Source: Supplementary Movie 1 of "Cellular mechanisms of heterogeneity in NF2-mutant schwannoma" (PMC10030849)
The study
The authors culture primary mouse Schwann cells, isolated from adult sciatic nerve, with or without the tumour suppressor gene Nf2 (which encodes merlin), and compare their shape, cytoskeleton, cell contacts and signalling to learn how tumours of these cells come to vary.

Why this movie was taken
It is the wild-type (Nf2 flox/flox, gene not deleted) half of a pair used to compare encounters between cells; a companion movie shows Nf2-deleted cells. The file order points to the wild-type movie; nothing printed in the frames confirms it. It is a single panel of transmitted light (the authors call it phase contrast), with no fluorescent marker, so grey levels show only cell outlines and texture. Cells were plated, left 15 min to adhere, and unbound cells were washed away. Imaging was at 20x, one frame every 5 min, for up to 24 h, played at 7 frames per second; the file contains many repeated frames. No clock or scale bar is printed.

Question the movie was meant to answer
When wild-type Schwann cells come into contact with one another, how do they behave, and how long does the contact last?

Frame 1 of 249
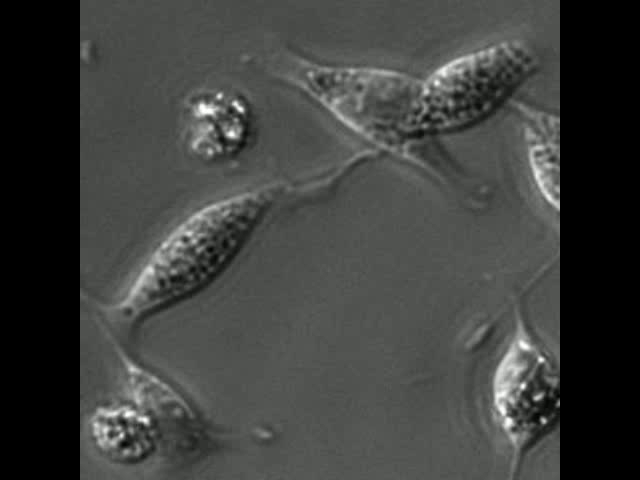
Adult Schwann cells taken from the sciatic nerve have lost the axons they would normally ensheathe, and in culture such cells usually settle into a motile, bipolar form: a soma drawn out into two processes, stiffened by microtubules and tipped by actin-rich endings that explore the substrate. When a tip meets a neighbour, adhesion molecules such as N-cadherin can hold the pair together, while contact signalling can make the tip collapse and the cells part. Merlin, the Nf2 product, links membrane and cortical actin and in other work restrains Rac and growth signalling at contacts. These presumed wild-type cells are the baseline: do they stay joined or separate, and after how long?

The cells have already attached and polarised, and contacts already exist. The central spindle cell extends a thin, slightly wavy process to the edge of a broader neighbour, whose body is overlapped by a second granular cell. Its opposite pole closely approaches, and may touch, another cell's fine process. One still cannot show whether that long process is advancing, adhering or being pulled out as the cells separate. The granules are probably vesicles, lipid or ingested myelin; the rounded, refractile bodies may be poorly attached or dying cells, or debris.

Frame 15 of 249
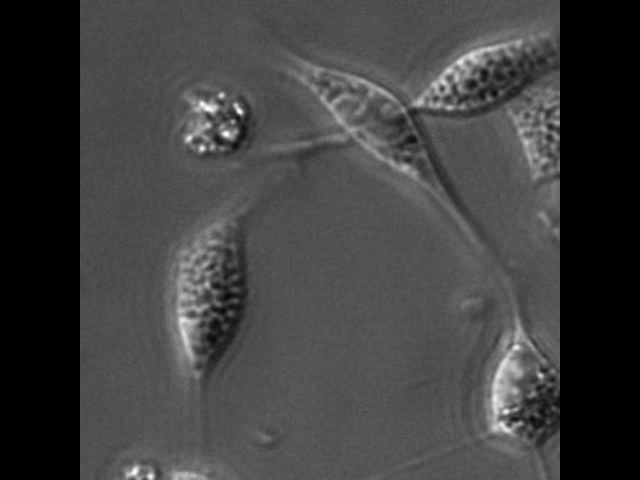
The wild-type cells are reducing broad contacts to narrow ones while staying linked through their processes. The two overlapping cells slide apart until only the tapered tip of the granular cell touches its neighbour's flank, so body overlap is not held, but this point of contact persists. The freed neighbour narrows into a spindle and sends its opposite process out to meet the tip of the cell below it, making a new end-to-end contact.

The central cell's lower pole joins the departing lower neighbour. As that cell withdraws, the link becomes thin and straight, and the central soma swings into line and follows it. This suggests a tether under tension, probably cadherin adhesion coupled to actomyosin, although active migration could contribute. Its upper process becomes faint, while a straight strand remains on the former neighbour's flank. I earlier gave that whole strand to the central cell; part may belong to the neighbour. Whether the upper contact has broken is unclear.

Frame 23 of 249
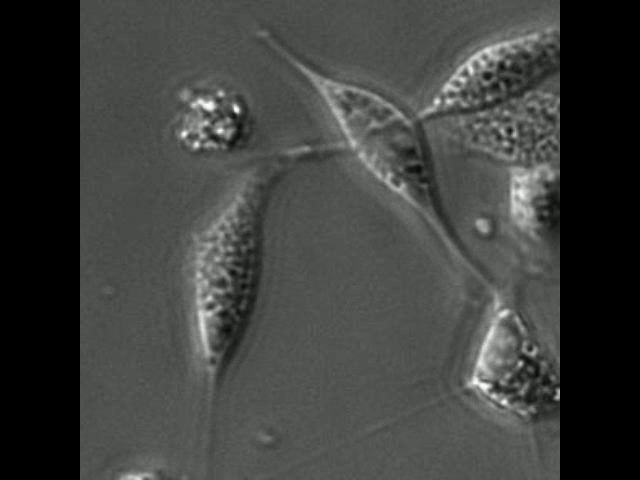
The wild-type cells are holding their contacts and drawing closer together. The end-to-end link between the spindle neighbour and the cell below it shortens without breaking. Both somata move toward the junction, the lower cell further, and the spindle's opposite process sharpens into a thin strand, like a trailing end under tension. Cadherin-anchored actomyosin contraction probably reels the pair in, though each could also be crawling.

The granular cell formerly at the centre now moves back toward the spindle. Its upper process thickens and joins the strand on the spindle's flank, so my "former neighbour" was premature: that contact was either kept or remade. Its soma moves away from the departing lower cell while the lower tether stretches, so that tether is not simply towing it; upper traction or active migration now dominates.

The other granular cell's tip still holds the spindle's flank, and a broader cell spreads toward the same site without a clear contact yet.

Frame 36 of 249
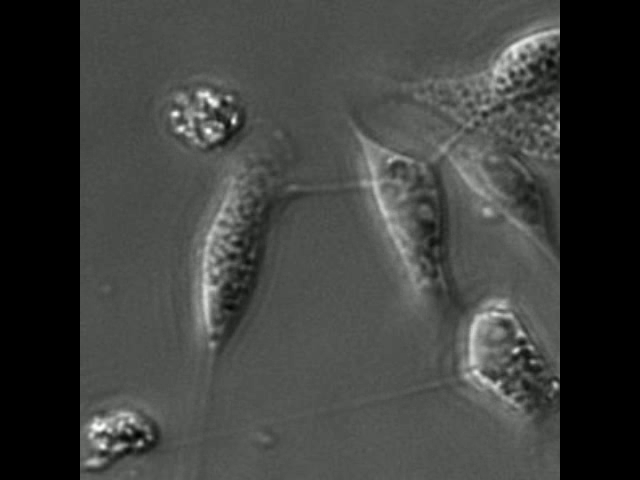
The spindle cell is translocating toward its lower partner while its other contacts stretch rather than let go. Its soma advances, a thin veil spreads at its leading end, its trailing process shortens, and the end-to-end link becomes a short neck. The lower cell moves much less, so crawling with rear retraction now explains the approach better than mutual reeling in.

The upper granular cell stays attached to the spindle's flank, but its tapered tip thins into a straight bridge, suggesting adhesion under load. Another cell, probably the rounded one beside it, flattens and extends a tip to this junction, while the broad granular cell sends a veil toward the spindle's trailing end.

The left granular cell briefly parts from the strand, exposing a fan-shaped ending, then meets it again as its own front spreads past. I was wrong to treat that contact as stable: it breaks and re-forms. The strand, whose line continues across the spindle's body, probably belongs to the spindle or to a cell crossing it.

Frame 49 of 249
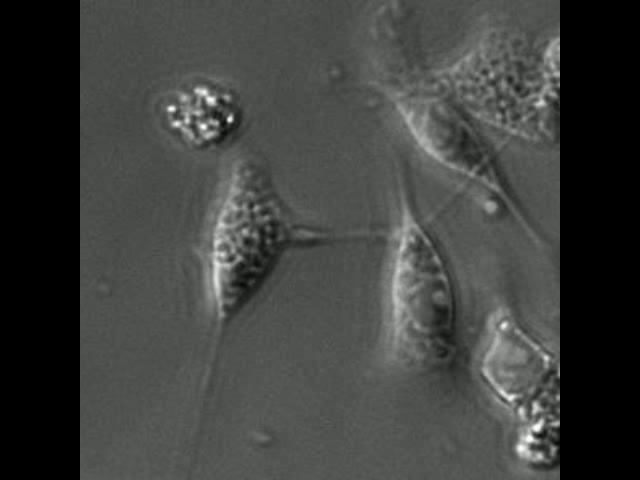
The wild-type cells are giving up broad contact but keeping fine tethers. The spindle crawls on behind a broad leading veil while the lower cell moves off. Their neck thins and is no longer visible at the end, so this end-to-end contact has probably broken, although a very thin veil could escape detection.

The spindle's other links move toward its rear as its soma advances. The upper granular cell's bridge lengthens into a fine thread without snapping, and the newly flattened cell migrates beneath or over it, sliding against the broad granular cell instead of stopping. The left granular cell broadens toward the spindle, then builds a thick conical process along their shared strand. The strand is therefore probably at least partly its own process, reinforced by actin and microtubules under load.

The refractile body at the far end of the lower cell's strand abruptly arrives beside that cell as the strand vanishes. Elastic or actomyosin retraction probably reeled it in, supporting poor substrate attachment.

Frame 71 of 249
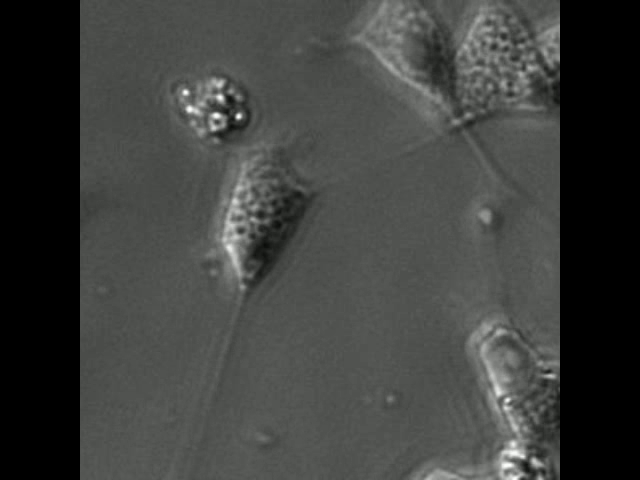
The spindle cell breaks away from its neighbours while they stay linked to each other. As it crawls off, its rear and the two threads to the left and upper granular cells form a three-way junction. The rear link stretches, then releases; the threads straighten from a Y into one line, direct evidence that they were under tension. The spindle rounds its rear and moves nearly out of view, leaving the granular cells joined by one thin tether.

A swelling leaves the left granular cell's side, reaches the junction, then travels up the other thread to the upper cells. So I was probably wrong that the left cell was building a process: this looks more like the swollen, retracting tip of an upper cell's process, though cytoplasm carried along a shared tether is possible.

The flattened cell reverses, trailing a long process, and settles against the broad granular cell. The lower cell, which now carries the refractile body, extends a point to the spindle's leading veil; the two then lie flank to flank for some 10-15 min while the spindle slides past. Their contact was therefore re-made, or had never quite broken. The lower cell itself hardly moves, and once the spindle has gone it spreads its upper end.

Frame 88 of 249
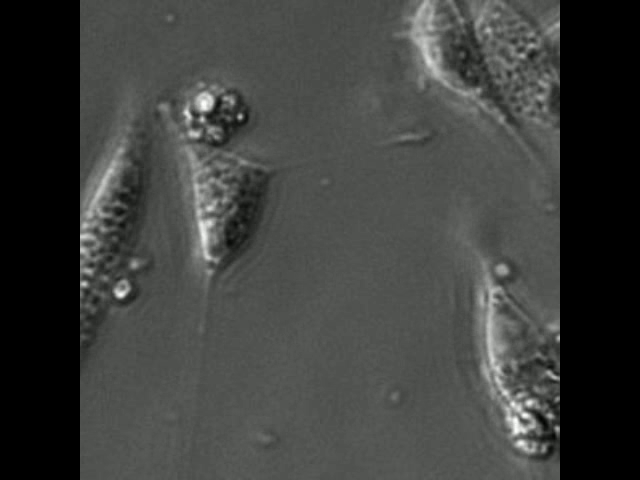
The last thread between the left granular cell and the upper pair gives way. The upper flattened cell sends a long process toward the rounded refractile body, then withdraws it, narrows and shifts away, and the thread comes off at the junction. Its swollen end stays almost where it was, still joined to the left cell, so this looks more like adhesion release than recoil under high tension; the end is probably still stuck to the substrate. This revives my earlier idea: the swelling was probably the left cell's own process tip advancing along the tether, not an upper cell's retracting tip.

The flattened and broad granular cells remain side by side, so contact loss is selective. The spindle has left view. The lower cell, which carries the refractile body, takes up the free space: its upper end sharpens, spreads a veil and advances toward the upper pair, suggesting Rac-driven protrusion where a neighbour no longer lies. That veil and the flattened cell's trailing process appear to meet for about 5-10 min, then separate as both pull back. A new granular cell extends alongside the left cell, which sends up a short process of its own; no clear contact forms yet.

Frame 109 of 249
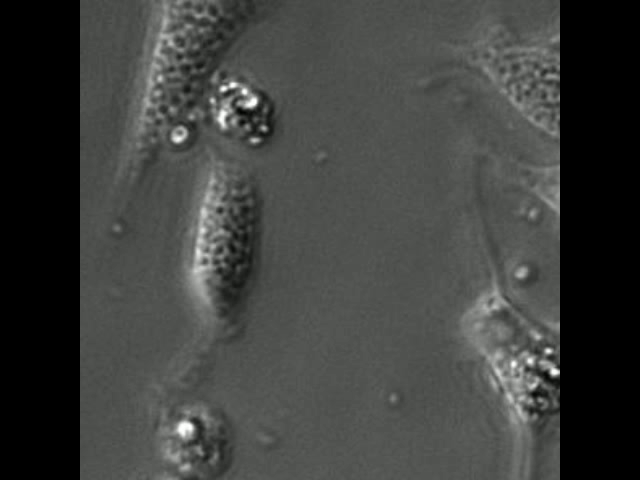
The left granular cell loses its last tether to the upper pair and reverts from a three-cornered to a two-ended form. First the flattened upper cell spreads a ruffled veil, and the thread again spans the gap to the pair. My earlier break was therefore premature: the link re-formed or had become too faint to see. About 5 min later the thread and its swelling are gone, and the corner they anchored rounds off. Loss of that anchor probably let cortical actomyosin pull the corner in. The cell's lower process then thickens, ends in a fan and leads the soma away, consistent with protrusion shifting to that pole; it reaches toward a rounded, refractile cell.

The new granular cell glides past in the opposite direction, carrying a small adherent body. Any touch with the left cell's short process is brief. The flattened cell leaves the broad cell's side and passes out of view, unless it is the bright, rounded cell then seen at the field's edge; either way that pairing does not last.

The lower cell's upper process lengthens without clear contact, and a lobe briefly bulges from its flank.

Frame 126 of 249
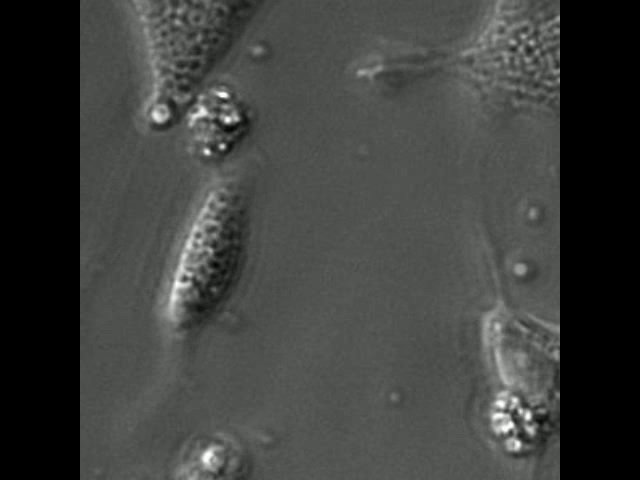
The wild-type cells are now mostly exploring and separating, and the only contact that may form is fleeting. The left granular cell keeps its two-ended shape and creeps behind its lower process, which swings away from the rounded, refractile cell. That cell shifts to one side and back, so it is probably loosely attached, and the meeting I anticipated does not become a lasting contact. The new granular cell pulls in its trailing process and becomes blunt at the rear, still carrying the small body; actomyosin contraction after adhesion release would explain this.

The broad granular cell extends a process into open substrate; late on, a thin veil gives way to a narrower arm with a ruffled tip, suggesting Rac-driven protrusion that has partly folded back. A pointed neighbour beneath it meets the lower cell's thin upper process: their edges briefly form one continuous curve, then the neighbour leaves view as the process shortens and fades.

The refractile mass on the lower cell gathers into a ball at its lower end while the body flattens. It is probably the same body that snapped onto this cell earlier, now standing clear of the cell's own granules, rather than a cluster of its vesicles.

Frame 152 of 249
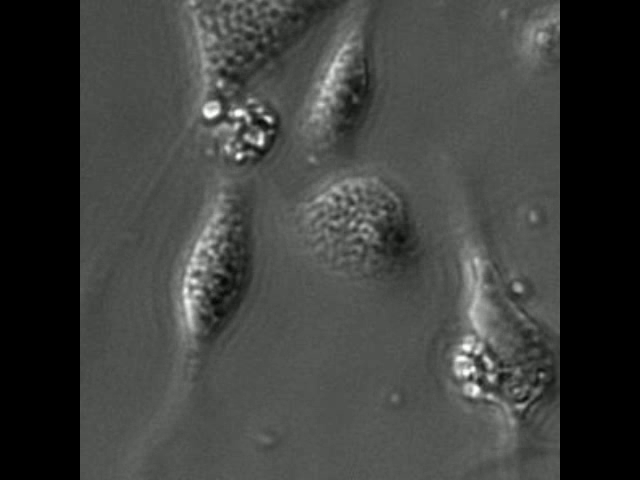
The wild-type cells are crawling into the open space, and their new encounters remain brief. The broad granular cell loses its exploratory arm: its shaft thins, leaving the ruffled tip as an isolated remnant, while the body becomes a compact fan advancing on another side. Its thin trailing strand later disappears. This fits loss of a poorly anchored protrusion, a new Rac-driven front and actomyosin-driven rear release.

A following cell touches or overlaps the fan's rear, but a gap soon opens. The follower shortens, turns and re-elongates, which resembles contact repulsion, though simple crowding or independent steering could produce it.

The left granular cell's lower process thickens as the loosely attached round cell reaches its tip, then that cell leaves view; the contact does not hold.

The lower cell's thin upper process reaches up to the fan's underside and stays close, probably touching, for about 15 min before the fan moves on. The process then broadens into a protrusion and the soma advances, a process trailing behind. The refractile ball travels on its flank, now distinct from the granular cytoplasm, which strengthens the reading of an attached cell or debris.

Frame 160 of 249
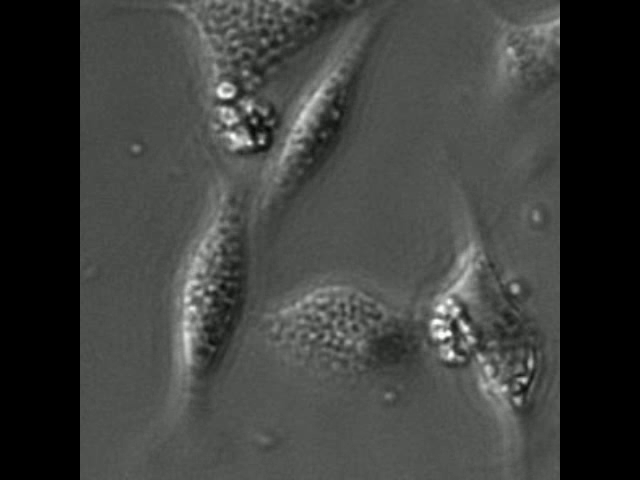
The wild-type cells are repolarising toward new neighbours, so fresh contacts are being set up where old ones were lost. The compact, fan-shaped cell crawls away from its follower and widens into two ends, one pointing at the left granular cell's flank and the other nearly meeting the lower cell beside its refractile ball. Any touch there may involve only a veil too thin to see. The dark, smooth patch at that end is probably its nucleus or thicker cytoplasm.

The follower first spreads a broad front toward the fan, which weakens my suggestion of contact repulsion. It then narrows and elongates and brings its tip beside the left cell's upper process, apparently touching it. Such a switch fits Rac activity becoming confined to one tip while microtubules support elongation.

The lower cell's upper process thins again and its flank forms a shoulder, so the broadening I noted was temporary. The ball moves forward relative to the soma's rear, supporting a separate attached body.

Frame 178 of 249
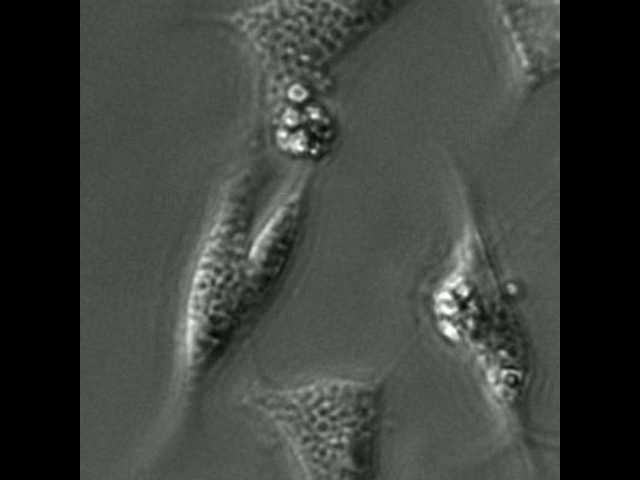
The wild-type follower turns its tip contact into a side-by-side pairing with the left granular cell, while the fan-shaped cell leaves its neighbours. The follower crawls down the left cell's flank until their granular bodies abut or overlap. Its rear stretches into a long, fine strand, then abruptly becomes a short tail ending near the refractile ball at the upper granular cell's tip. This fits front traction followed by adhesion release and actomyosin retraction. Sliding along the left cell rather than recoiling argues against uniform contact repulsion; adhesion, perhaps through N-cadherin, may guide it, but whether the pairing lasts is still open.

The fan withdraws and its nearer edge becomes concave between two pinned corners. A thin thread from one corner runs toward the lower cell's ball, so they probably did touch, although a retraction fibre stuck to the substrate would look the same. The lower cell's body narrows and its ball shifts onto the soma, while its upper process persists.

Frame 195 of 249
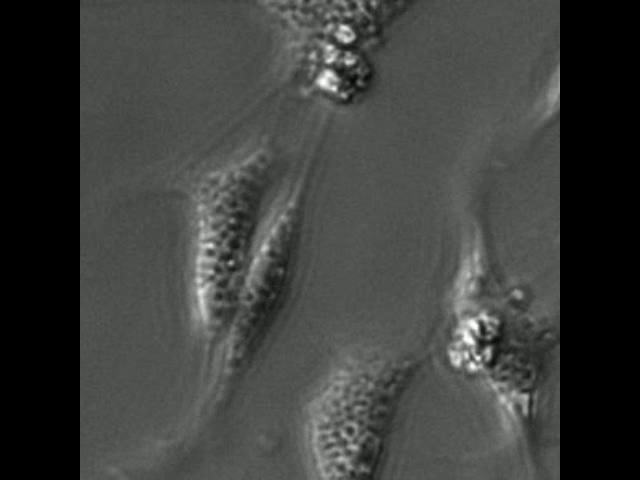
The wild-type pair stays in side contact but is sliding past itself, so the contact guides movement without locking the cells together. The follower elongates down the left granular cell's flank while the left cell's soma shifts the opposite way, and the gap between their upper ends deepens, leaving them abutting near their lower ends. The follower's tail stretches into a fine strand reaching the ball as the upper granular cell withdraws and carries the ball along. The left cell's upper end widens into a corner with a thin veil, probably Rac-driven spreading.

The fan briefly shows a second thread reaching the pair's flank; it detaches, shortens and disappears. Its thread toward the lower cell instead thickens into a tapered process ending beside that cell's ball, which favours true contact over a passive retraction fibre. Its concave edge then bulges into a veil, suggesting renewed protrusion. The lower cell spreads a granular, ruffled side lobe, and its upper process nears another cell's process without clear contact.

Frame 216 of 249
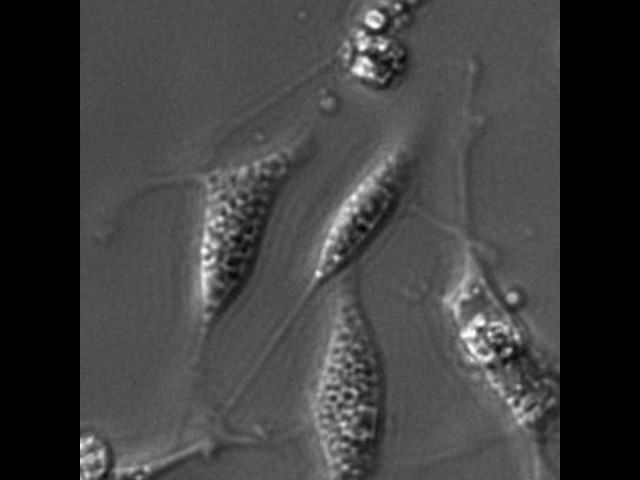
The follower ends its side contact with the left granular cell by reversing, so this wild-type pairing loosens within the movie, after roughly 40 min side by side. Their bodies first abut only at the left cell's lower end, then a gap opens and the follower's soma moves away along its former tail. That tail swings clear of the ball and shortens into a blunt leading end, while the old front is drawn into a long, straight strand, consistent with Rac activity switching poles and a rear still anchored under tension. The strand and the left cell's lower process converge on the branched tip of an arriving cell, so an indirect link may remain.

The fan-shaped cell retracts its process from the lower cell, narrows into two ends and brings its new tip to the follower's rear, apparently touching it. The lower cell's upper process meets the neighbouring process only briefly, if at all; it elongates, and a fine side thread now reaches toward the follower. The left cell widens further between two corner processes.

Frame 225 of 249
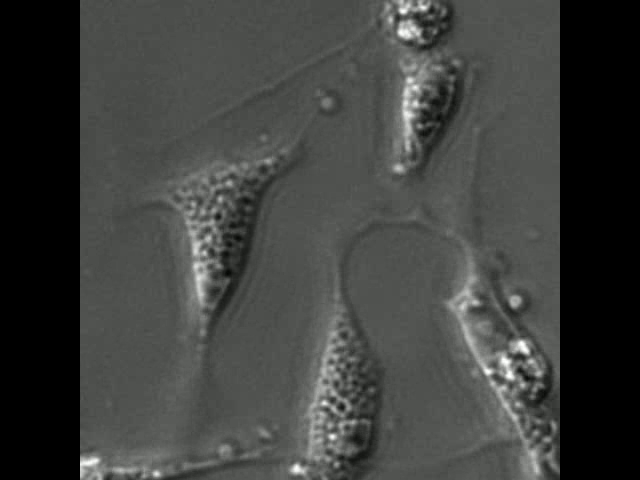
The follower completes its escape, and the two cells it leaves behind become linked to each other. Its long strand disappears and its rear gathers into a compact, bright knob, as expected when rear adhesions release and actomyosin hauls the tail in, so the indirect link I raised through the arriving cell is lost. Its other end broadens, and the soma moves up to abut the ball by the upper granular cell.

The fan-shaped cell's tip and the lower cell's side thread first meet at the follower's knob, then stay joined as one continuous arch after it leaves. A small peak on the arch points toward the departing cell, suggesting recent pull. A free thread under tension would straighten, so this curve is probably the contractile edge of a thin veil pinned at both ends; a veil also fills the angle beside the lower cell's upper process.

The left cell's upper corner spreads into a veil, and the arriving cell loses its branches and nears the fan-shaped cell's flank, possibly touching.

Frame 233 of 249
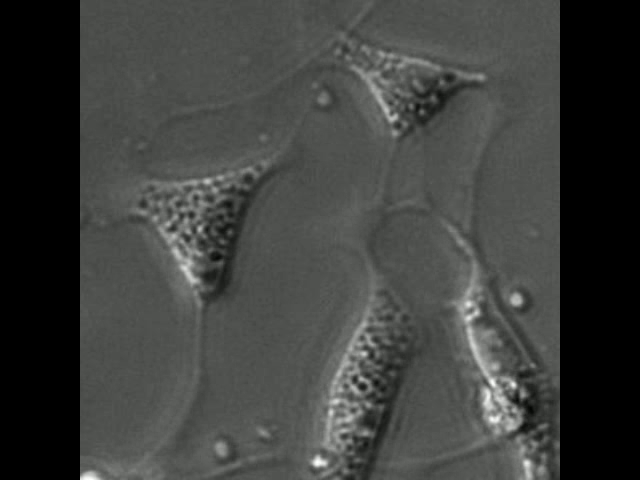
The follower, whose escape I called complete too soon, spreads back out and rejoins the cells it had left. As the ball at its upper end moves out of view, its compact body flattens into three corners. Its bright knob gives way to a point with strands running to the arch between the fan-shaped cell and the lower cell: first one, then two. Either the peak on the arch marked a surviving veil too thin to see, or the follower re-extended. Loss of contact with the ball may have freed its other end to spread. Its side corner nears the lower cell's upper process, and its upper corner meets the long fine strand above the left cell.

The fan moves toward the lower cell as their arch tightens but holds, consistent with adhesion under actomyosin tension, though crawling would also close the gap. The left cell pulls into a triangle, its lower process thinning to a curved thread. The arriving cell's body withdraws, so its possible touch with the fan did not become a broad contact.

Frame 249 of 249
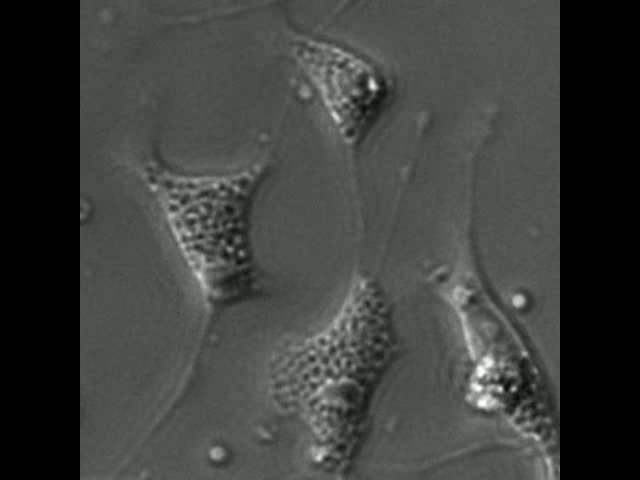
The wild-type cells end the movie exchanging one contact for another. The arch between the fan-shaped cell and the lower cell gives way, so the hold I described lasted only about 15 min. Their ends later rejoin through a short bridge at the lower cell's shoulder, which also parts, leaving a small tuft there.

The follower first draws its outer corner into a long process, then loses it abruptly. Its soma shifts away and the corner rounds up, as expected when adhesion fails and actomyosin hauls the process in. Its lower corner stays joined to the fan's tip by one straight thread, probably under tension. A second, beaded thread from the fan ends freely, so it is probably a retraction fibre.

The fan pushes out a broad granular lobe away from the lower cell, and the left cell spreads a ruffled foot, both suggesting new Rac-driven fronts.

Across this movie, these cells meet repeatedly, but broad contacts loosen within tens of minutes while fine tethers often outlast them. On its own, without the Nf2-deleted comparison, it cannot show merlin's role.

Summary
Presumed wild-type Schwann cells, without axons to ensheathe, crawl by protruding at one pole and retracting the other. They adhere at cell tips and flanks. Probably Rac-driven protrusion makes contacts, while adhesion failure and actomyosin contraction end them. The 249 file frames hold 59 different images, so at one per 5 min the movie covers about 4.8 h.

At frame 1, cells overlap and share processes. By frame 49 (60 min), broad overlaps have narrowed to fine tethers. The spindle slides past the lower cell and is almost out of view by frame 71 (85 min); the lower cell, which has picked up a refractile body, then spreads into the free space. The left cell's last tether to the upper pair is lost between frames 92 and 96 (110-115 min). Around frame 126 (150 min) cells mostly explore alone. The follower and left cell then pair side by side, clearly by frame 178 (210 min), and a gap separates them by 208 (245 min). The last cells exchange thin tethers until frame 249 (290 min).

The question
The movie answers the question partly. These cells meet, touch by a tip or slide along each other, then usually separate; no broad contact in view lasts throughout. The follower and left cell touch by a tip at about frame 160 and lie side by side from about 170 to 203: roughly 55 min in all, 40 min of it side by side. The arch between the fan and the lower cell lasts about 15 min (frames 220-233). Fine tethers can last longer: the left cell's link to its neighbours runs, with breaks, for about 110 min. Touches through thin veils, cells leaving view and 5-min sampling limit precision. Cultured Schwann cells are known to repel each other on contact, with N-cadherin presenting Slit2/3 (PMC11052573), but here recoil is not uniform.

In the companion movie of Nf2-deleted cells, two groups meet after about 30-40 min and stay broadly joined for the remaining 4 h. That fits merlin limiting stable contact, but those cells are much more crowded, and it is one field of each kind.

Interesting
Cell form seems to follow its anchors. The left cell rounded off a corner within about 5 min of losing its tether and became two-ended (frames 92-109), and it ends with a concave edge between two corners (249). Contact number might therefore create shape diversity without genetic change. Moderate confidence; test by cutting tethers with a laser, or plating on micropatterned adhesive spots, with and without myosin inhibition.

A swelling moved out along a tether between cells, then drifted partway back (frames 49-92). It is probably an advancing process tip, but could be an upper cell's process end or transported cytoplasm. Low confidence; test with cells carrying different membrane and cytoplasmic labels, plus electron microscopy of the junction.

Refractile bodies ride on crawling cells. One, at the end of a fine strand, snapped onto the lower cell within a single 5-min interval (frames 36-41), and probably the same body is still there 4 h later, though the cell's own granules partly hide it for a time. Schwann cells clear myelin and dead cells, using receptors that include Axl and Mer (PMC8060502), so these may be bound targets; simple sticking is equally possible, and engulfment was not seen. Low confidence on function; test with annexin V, myelin and pH-sensitive dyes, and by blocking those receptors.

